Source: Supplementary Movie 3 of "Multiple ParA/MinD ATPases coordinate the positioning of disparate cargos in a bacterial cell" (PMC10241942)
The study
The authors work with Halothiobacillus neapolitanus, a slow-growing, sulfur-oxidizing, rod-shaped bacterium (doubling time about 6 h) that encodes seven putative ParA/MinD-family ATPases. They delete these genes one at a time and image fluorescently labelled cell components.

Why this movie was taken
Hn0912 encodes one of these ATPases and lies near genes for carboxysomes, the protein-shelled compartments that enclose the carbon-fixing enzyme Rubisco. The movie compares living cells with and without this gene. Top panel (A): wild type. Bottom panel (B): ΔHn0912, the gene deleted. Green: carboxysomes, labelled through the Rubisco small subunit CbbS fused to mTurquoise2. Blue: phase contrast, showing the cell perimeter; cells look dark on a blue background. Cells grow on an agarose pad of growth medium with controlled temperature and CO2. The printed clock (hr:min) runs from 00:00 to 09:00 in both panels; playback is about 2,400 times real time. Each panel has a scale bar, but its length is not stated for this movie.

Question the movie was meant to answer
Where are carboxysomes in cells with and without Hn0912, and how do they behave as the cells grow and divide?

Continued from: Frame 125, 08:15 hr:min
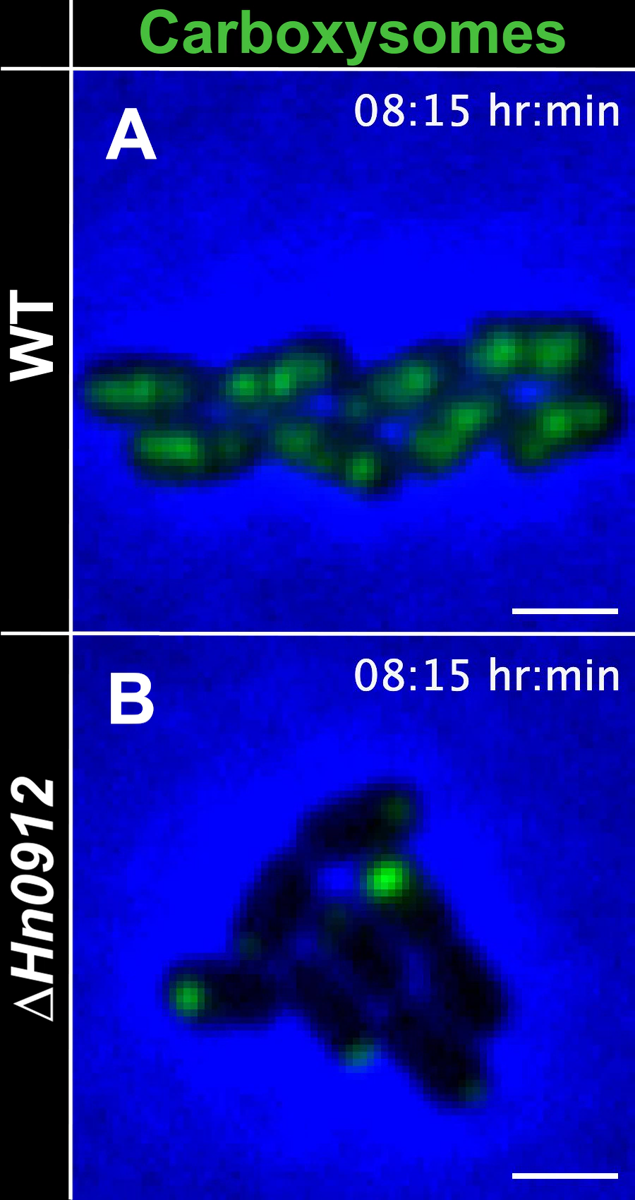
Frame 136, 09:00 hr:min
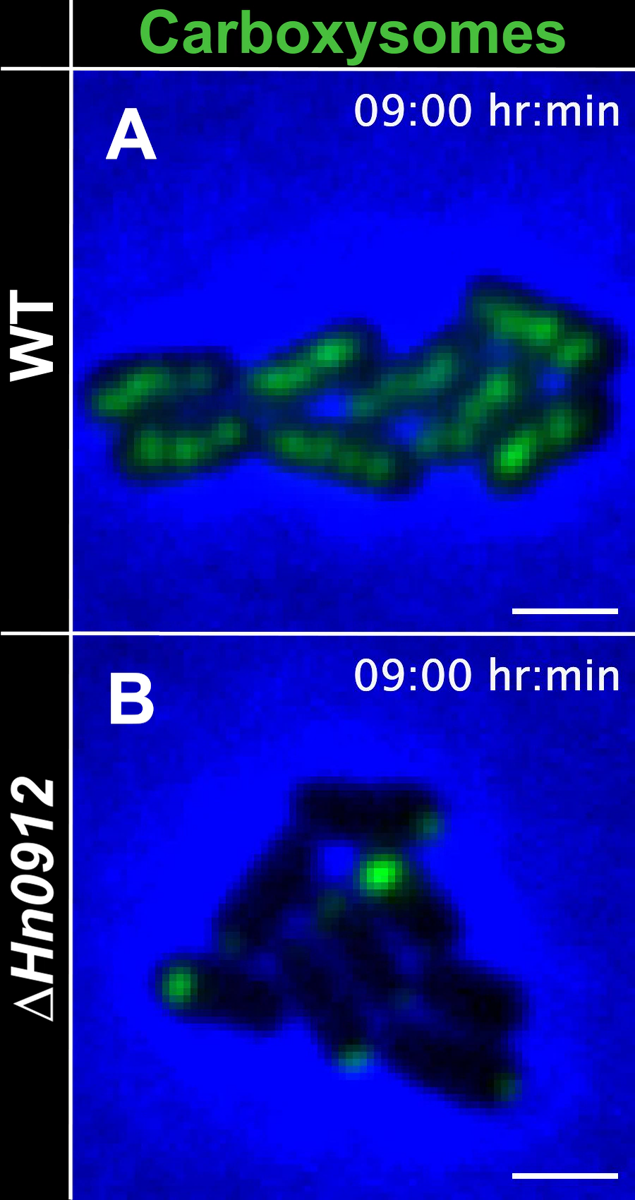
The ΔHn0912 lineage completes its third round of division, and the brightest cluster is again inherited by one daughter. That cell's halves bend apart by 08:50, leaving the focus at its old pole. The sister has no obvious focus, only a weak trace near its inner end that could belong to a neighbour. The faint-tipped pair swings wide open, and the outer daughter's polar focus gains about half again in signal, perhaps through new assembly. All clear cargo remains polar, so division keeps passing the unequal distribution on.

The roughly eight wild-type cells elongate and push one another out of line while all keep redistributing carboxysomes. In one, the strongest signal lies near one end at 08:50 and near the other by 09:00; another gathers a bright spot at 08:50, then spreads it into a row.

Both lineages grew from one cell to about eight. Their projected area rose about fourfold in wild type and fivefold in the mutant, from different starting points in the cell cycle. In this single pair, losing Hn0912 therefore disrupts positioning and inheritance without obviously slowing proliferation. This agrees with earlier evidence that carboxysome aggregation does not make cells dependent on high CO2 (PMC8262871). The movie supports an McdA-like role, although neither Hn0912 nor DNA is visible.

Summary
Halothiobacillus neapolitanus packages Rubisco into carboxysomes, and each daughter needs a share. In this species and in a cyanobacterium, McdA on the nucleoid is known to spread them with McdB (PMC8262871); Hn0912 is probably that McdA.

The wild-type cell starts with CbbS foci in both halves and divides by about 01:05, stocking both daughters. Foci keep merging, separating and shifting along the cells. One daughter develops a lasting mid-cell cleft from about 03:50 and the other from about 05:45–05:50; the next round begins near 07:00 and separates about eight bodies by 07:55–08:15. All remain stocked at 09:00.

The ΔHn0912 cell starts with one bright polar focus and a faint one opposite. Division near 03:25 gives each daughter only its old-pole focus. By 05:35 the next divisions leave two of four cells nearly dark. The fainter main focus grows in place, narrowing a roughly tenfold difference in displayed signal to about twofold by 04:35, and small foci then grow at other poles. At 09:00 the two main foci remain at old poles and inheritance is still unequal among about eight cells.

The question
With Hn0912, carboxysomes are distributed along the cell, stay mobile and reach every daughter. Without it, visible carboxysomes collect at poles, barely move relative to them and are inherited unequally. The movie answers this clearly for these two lineages: 00:00 shows the placement, 03:25 and 05:35 the unequal inheritance, and 07:45 and 09:00 its persistence.

It answers the mechanism only partly. Nucleoid exclusion fits the polar foci and is known for clusters formed without McdB in this species (PMC12204374), but neither DNA nor Hn0912 is labelled here, and clumping cannot be resolved. One starting cell per strain and no complemented mutant limit generality; a fluorescence image cannot show whether the clustered carboxysomes still fix carbon.

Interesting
Polar clusters grow where they sit. The fainter main focus gains several-fold, and weak foci emerge at other ΔHn0912 poles from about 05:15 and strengthen to the end, at both tips of the nearly dark cells by 07:45. They could be new carboxysomes, growth of undetected inherited ones, or pieces released from a clump. I am fairly sure of the foci, unsure of their origin. Pulse-labelling CbbS, with a shell marker, would separate old from new Rubisco.

Nearly dark mutant cells elongate and divide between 05:35 and 09:00. Their small foci, inherited Rubisco or supplied CO2 may sustain them. I am confident they grow, but not why; tracking many lineages in air and high CO2 would test this. Projected cell area doubles about every 3.5 h in the mutant and 4.3 h in wild type, faster than the stated 6 h doubling time, so the pad conditions suit both.

Wild-type signal sometimes shifts between cell ends within about ten minutes, perhaps following a moving ATPase gradient. I am moderately sure, given focal drift. Faster three-dimensional imaging with labelled Hn0912 and DNA, plus an ATPase-dead mutant, would test it.

